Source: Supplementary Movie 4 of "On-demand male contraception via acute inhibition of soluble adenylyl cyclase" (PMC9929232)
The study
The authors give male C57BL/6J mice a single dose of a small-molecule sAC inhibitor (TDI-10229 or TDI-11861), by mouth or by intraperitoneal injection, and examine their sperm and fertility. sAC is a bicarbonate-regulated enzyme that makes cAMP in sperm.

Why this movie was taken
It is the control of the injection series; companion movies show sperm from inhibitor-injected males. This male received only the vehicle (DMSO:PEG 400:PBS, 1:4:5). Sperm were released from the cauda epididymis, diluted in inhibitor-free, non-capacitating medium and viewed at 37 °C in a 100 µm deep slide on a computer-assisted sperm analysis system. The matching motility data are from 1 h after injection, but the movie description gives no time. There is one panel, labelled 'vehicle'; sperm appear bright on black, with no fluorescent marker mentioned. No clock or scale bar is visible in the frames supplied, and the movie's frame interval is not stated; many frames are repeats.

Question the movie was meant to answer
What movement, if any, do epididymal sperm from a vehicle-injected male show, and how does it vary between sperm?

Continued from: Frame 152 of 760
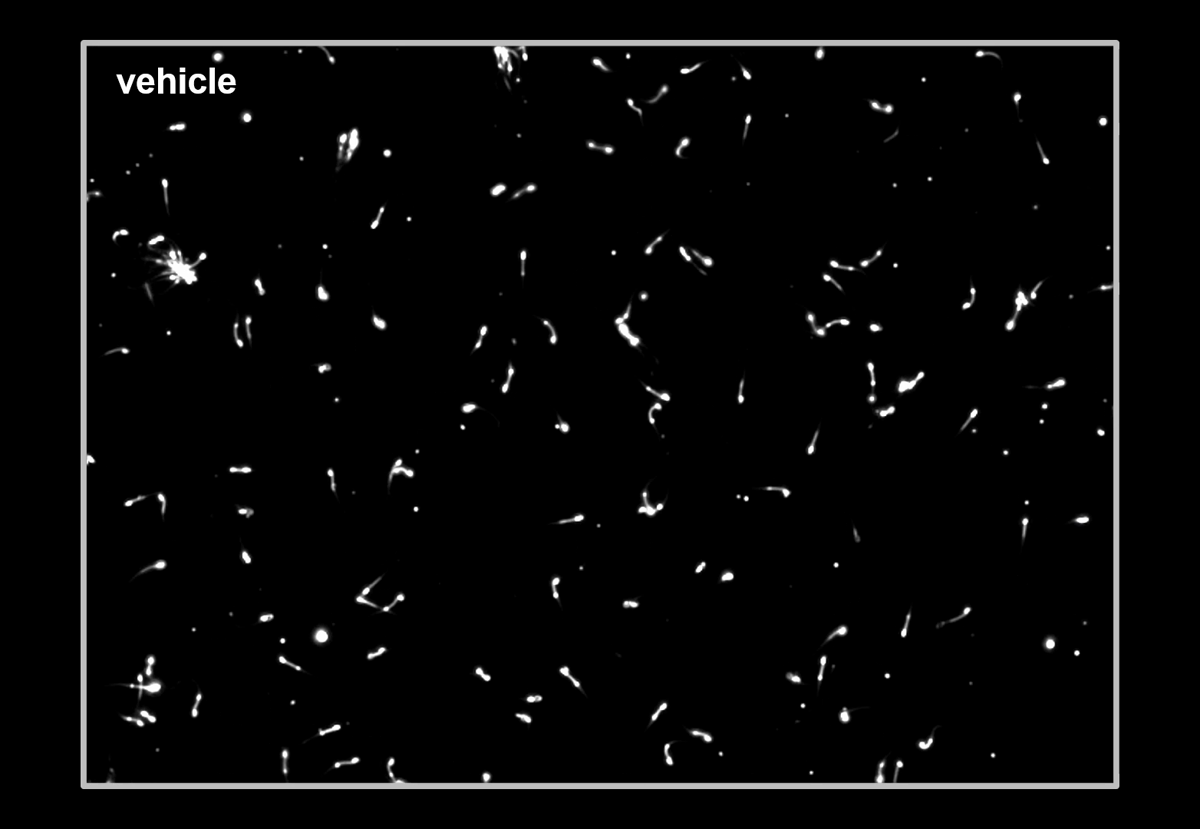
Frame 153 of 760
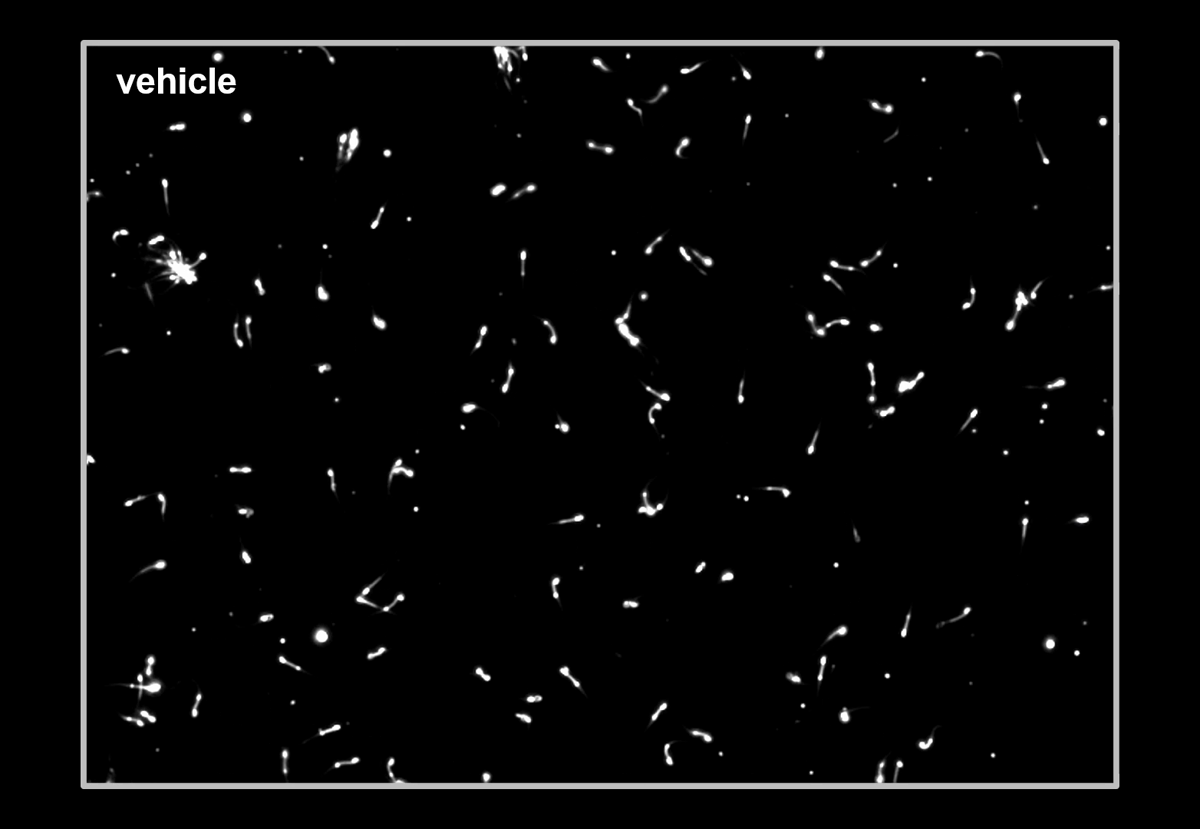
The sperm show no visible change over this step, and this is almost certainly a repeated image rather than a pause in beating. Every cell holds its exact posture, including those whose flagella were bending a few frames ago: the cluster keeps the same open fan of tails, the side-by-side pair remains together, and the sperm ahead of the cluster keeps its shape. Independently beating flagella, each at its own phase, would not all stop at once and leave even the loosest tails unmoved.

Stillness across one step therefore cannot identify an inactive sperm. The cells called immobile earlier earn that label only because they kept their place and posture while neighbours moved. Because repeats like this one stretch the playback, the number of frames between two postures is also no guide to beat frequency or swimming speed.

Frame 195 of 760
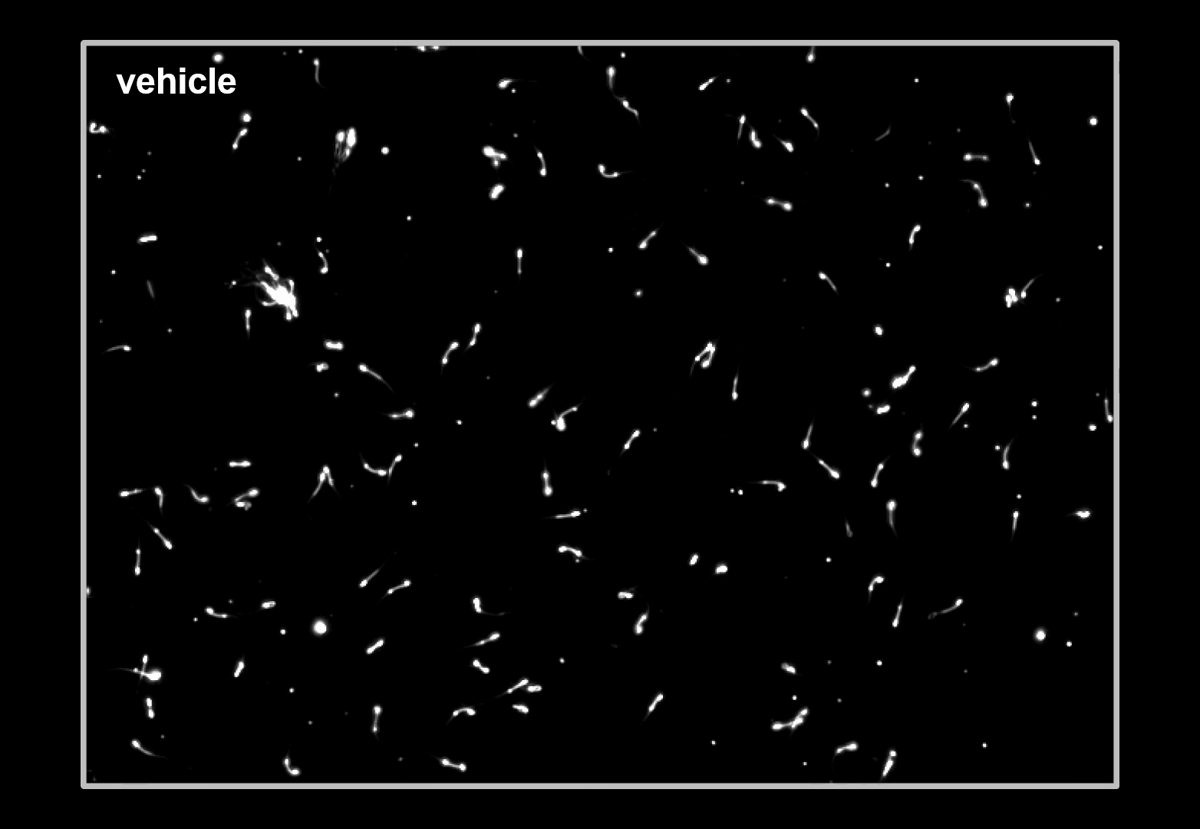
The beating cluster not only advances but turns: after a fairly even run head-first, its massed heads veer obliquely, past the motionless member of the side-by-side pair. Probably the balance of thrust among loosely held, out-of-phase flagella shifted, or the sperm it met altered its drag. That sperm kept its place until the cluster arrived, with a cluster body swinging out beside it as a separate cell; now the heads lie beyond the spot and no separate cell is visible there, though bodies and tails could hide one. As the cells are replayed, this is the earlier collision again, and it does not decide between capture and overrunning.

The departing pair member travels on a nearly straight path to another fixed sperm, while the one ahead of the cluster bends into tight arcs and gains less ground. The slow, tilting cell creeps toward a fixed neighbour. Several straight sperm never leave their places, so progressive, inefficient and immobile cells still coexist. Broken outlines midway were decoding damage, not fragmenting sperm.

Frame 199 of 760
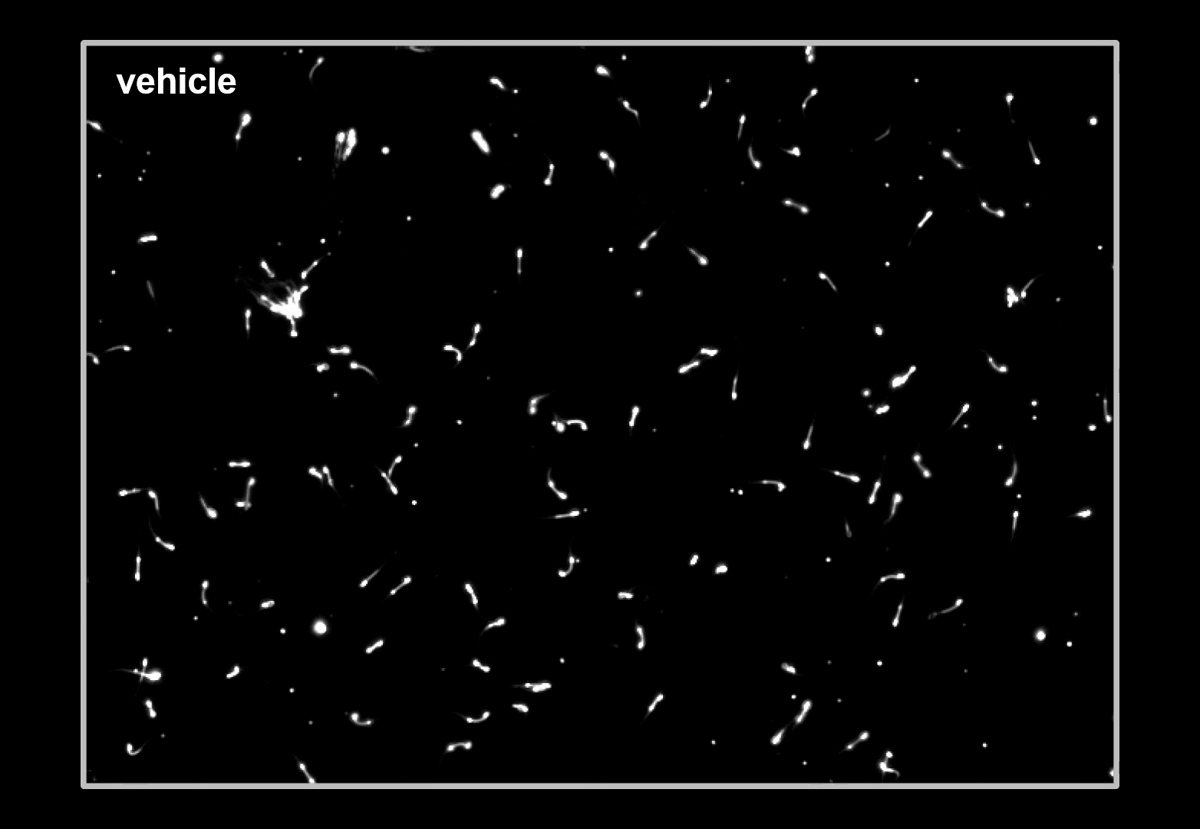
The cluster is opening as it advances: its massed heads creep steadily onward and the body at the leading edge juts further ahead, while one at the rear edge moves slightly the opposite way, leaving a gap between its bright body and the main mass. That rear cell is probably pushing outward with its own flagellum against loose tail entanglement, although its tail could still be caught. A free sperm also approaches the cluster's flank without visible contact.

Below the cluster, one sperm swings its tail from a shallow arc to the opposite curve and back, its head yawing sideways while gaining a little ground, as reaction to the alternating beat predicts. Further down, a swimmer crosses the end of a fixed sperm and its head emerges beyond, without displacing that cell; passage at a different depth or only weak contact fits better than firm adhesion. Another bends into a hook beside a motionless neighbour, so active and immobile cells remain intermixed.

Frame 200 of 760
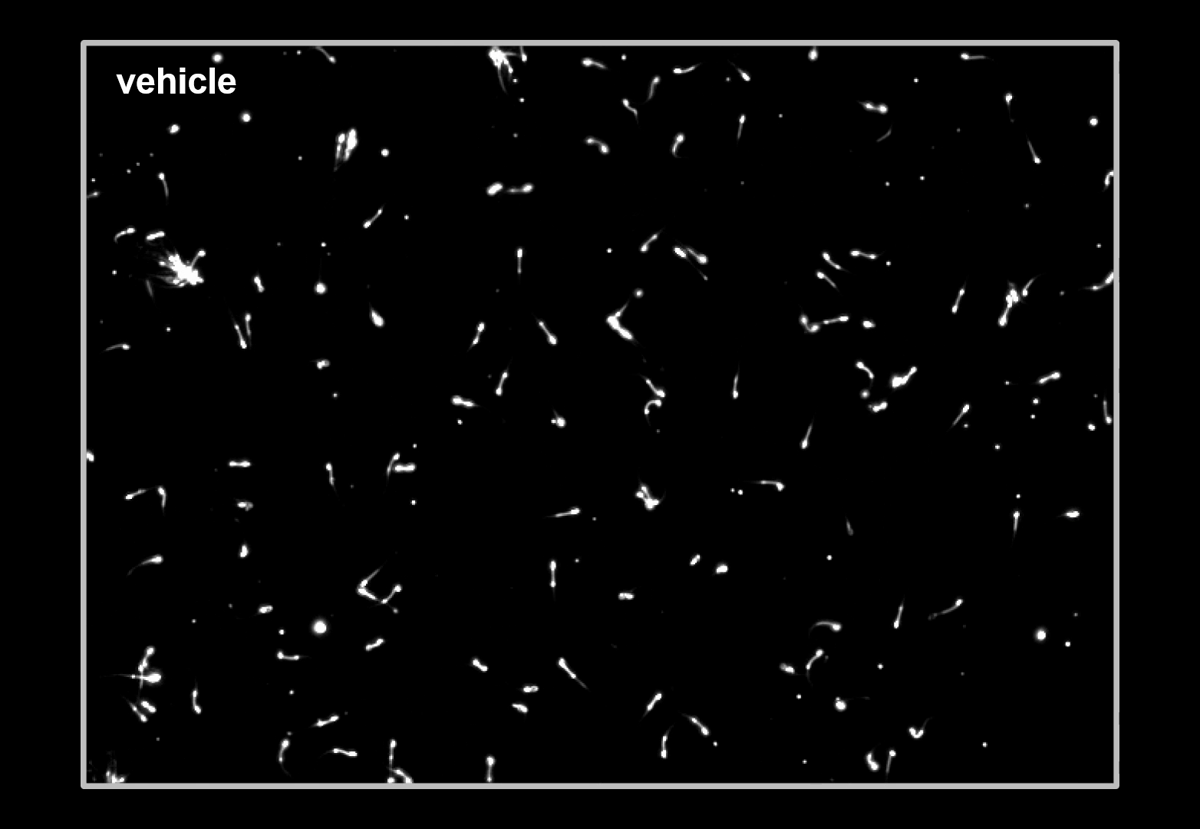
The sperm have almost certainly not reversed course; the clip appears to have restarted again. The cluster drops back along its head-first path, against the thrust of its flagella, and the side-by-side pair is reunited, while specks and the small aligned group hold their places as no bulk flow would allow.

Comparing the clip's two ends also tests the cluster's collision. The sperm in its path is separate again, and the body at the cluster's rear edge a frame ago had similar length and orientation and lay only slightly aside. That body may therefore be this sperm, nudged and left behind rather than captured, or a cluster member falling back; identity across the restart remains uncertain.

Below, fixed sperm now stand without the swimmers that had joined them. Since this is the clip's beginning, it shows that those Y and V shapes formed by late arrival, not that they came apart. Whether the contacts would have lasted is unknown, but the fixed cells had clearly not been clumped with these swimmers from the start.

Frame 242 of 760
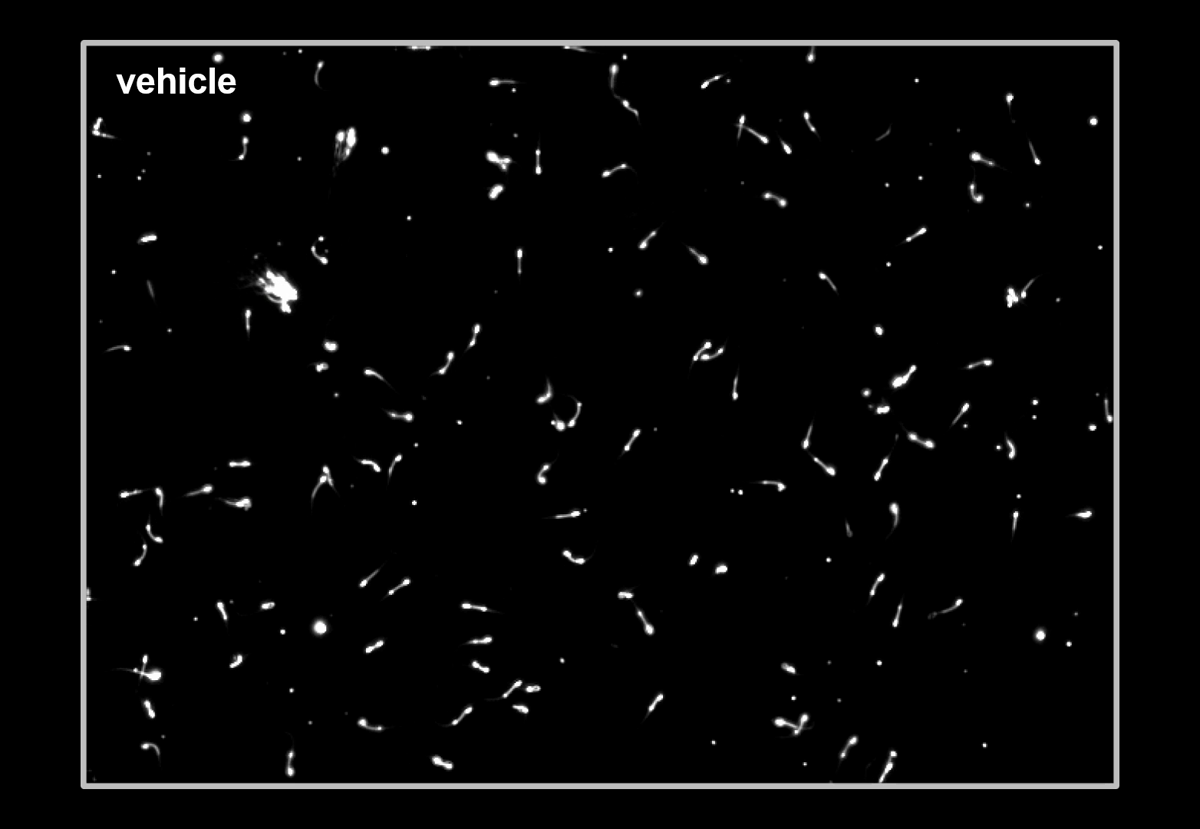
Flagellar thrust again carries the cluster and many free sperm head-first, probably through the same replayed clip, yet this pass allows a relative comparison. Absolute speed remains unknown, but all these cells share one interval: the sperm leaving the side-by-side pair makes roughly twice the cluster's net progress, while the tightly arcing sperm ahead of the cluster and the slow, tilting cell gain about a third of that sperm's distance. Its former partner and several straight sperm gain nothing. Across all trackable swimmers the cluster's rate lies just below the middle of the range, so clumping brings neither a clear speed advantage nor a clear penalty here. Members beating out of phase may partly cancel each other's thrust, but one cluster cannot show that.

The sperm in the cluster's path keeps its place until the leading body reaches it, then loses its separate outline. The cluster's rear and tails still cover that spot, so capture and simple overrunning both remain possible. Meanwhile the fan closes into a compact, oblique bundle, its flagella again only loosely constrained. The departing sperm ends close to a fixed neighbour; contact is not clear.

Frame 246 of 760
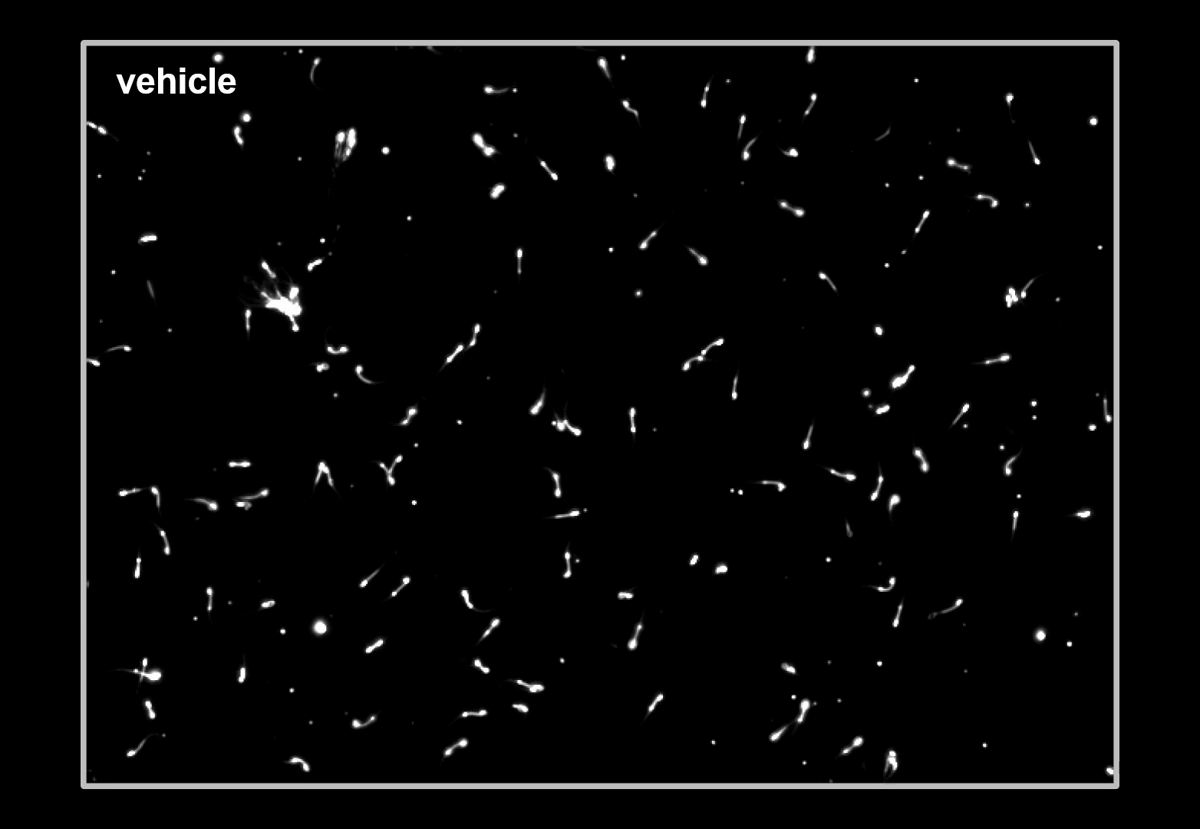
Flagellar beating opens the cluster's compact bundle into a fan again, with its leading body pressing steadily head-first while a separate body emerges at the rear and shifts slightly the opposite way. This is where an overrun sperm could reappear, which would fit overrunning better than lasting capture, but a cluster member slipping behind would look the same, and a replay adds no independent evidence. Its rearward shift still needs an active beat or a push from neighbouring tails.

Below the cluster, one sperm throws its tail into a curve on one side, then the other, and its head sways with little net advance, as alternating dynein activity predicts. The slow cell beside it goes from round to elongated to bowed, probably tilting back into view as it bends. A sperm on the cluster's flank unfolds from a hook and swings toward it without visible contact.

Farther off, a swimmer's head crosses the end of a fixed sperm to form a Y, yet the fixed cell is not displaced, fitting passage in depth or weak contact.

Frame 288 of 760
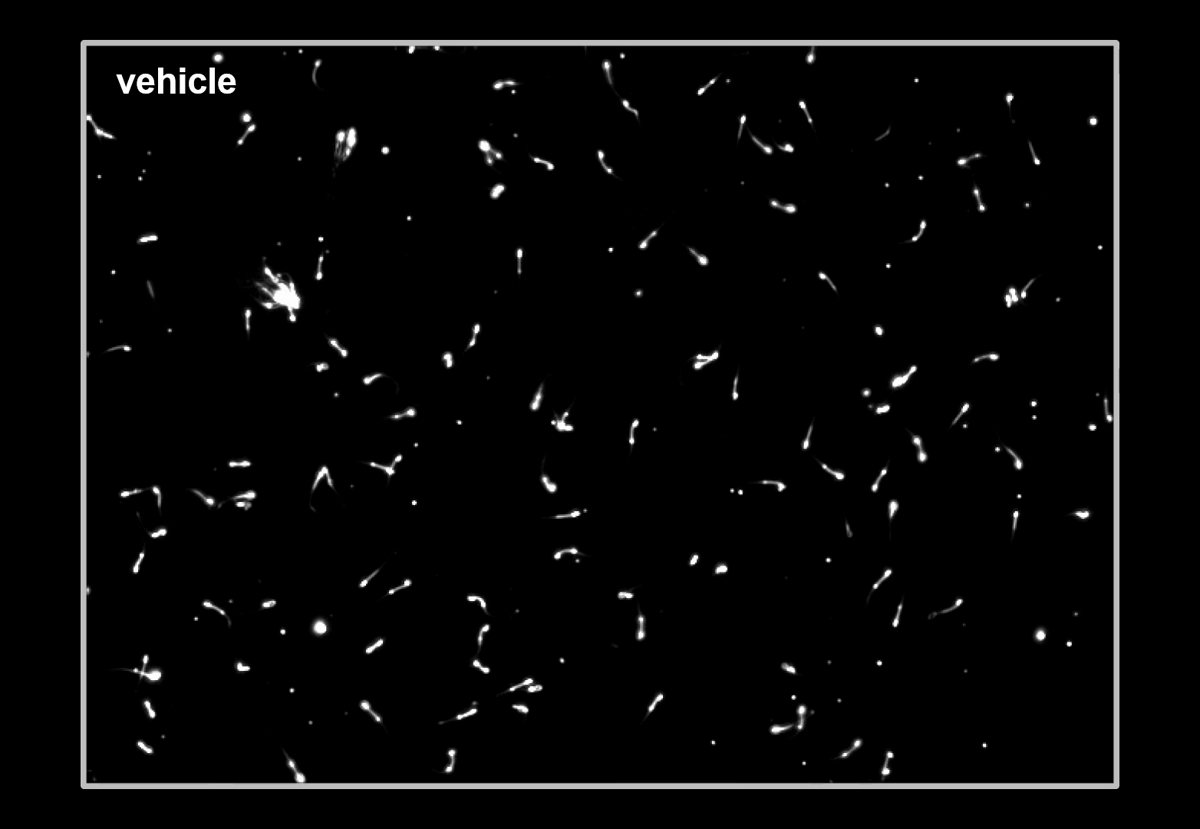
Flagellar propulsion separates passing encounters from real attachment here, in another probable replay: after the cluster drops back early on, its beating members push it head-first again, then turn it obliquely. Below and ahead of it, three free sperm swim into nearly the same spot, their bodies briefly almost a chain, and then leave in different directions. None stays held, so chance crossing in the deep chamber fits better than adhesion.

One of the three starts beside a fixed sperm and ends near a second one, looking round as it probably tilts, and covers about as much ground as the cluster. It is not the slow, tilting sperm nearer the cluster, which again bends and turns with little net travel, so looking round for a moment says nothing about how well a cell swims. The departing pair member swims farther, reaching the first fixed sperm to form a Y. Another swimmer makes a V with a different fixed cell, so both shapes arise from late arrivals. The fixed cells stay put.

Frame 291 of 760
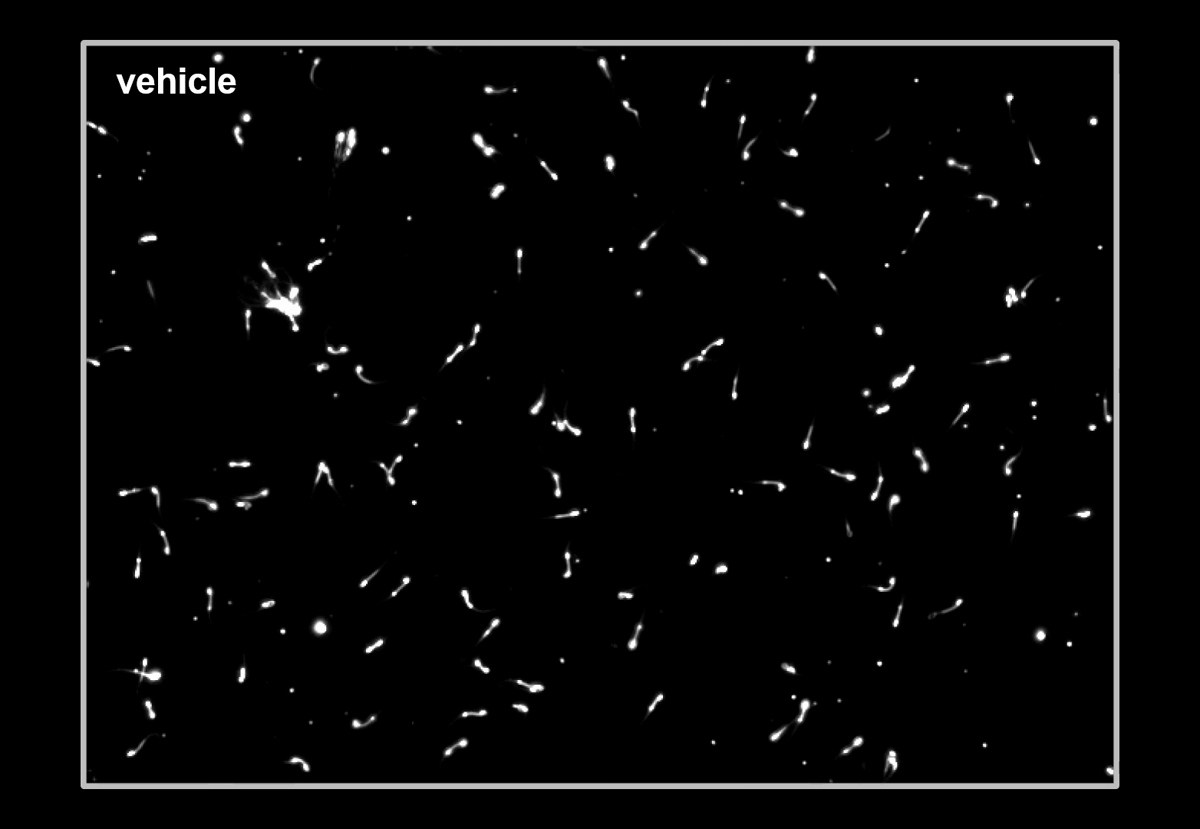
Flagella across this population pass to new phases of the beat, and the bends do more to turn the cells than to carry them forward. Below the cluster, one sperm folds from straight to a U almost in place. Its neighbour's tail reverses its curve while the head moves only a short way, as expected when dynein activity alternates between opposite sides of the axoneme. Farther off, an arched sperm straightens and swings through nearly a right angle. Net travel alone would therefore underrate how many cells are active.

In the Y, the fixed sperm holds while its partner pivots steeply past it. The round cell lengthens until it abuts its fixed neighbour, again fitting tilt.

The cluster's massed heads and front body creep on as its fan opens and the rear body draws apart. A sperm on its flank turns and nears it, without visible contact. The small aligned group and several straight sperm stay unchanged, so inactivity remains cell-specific.

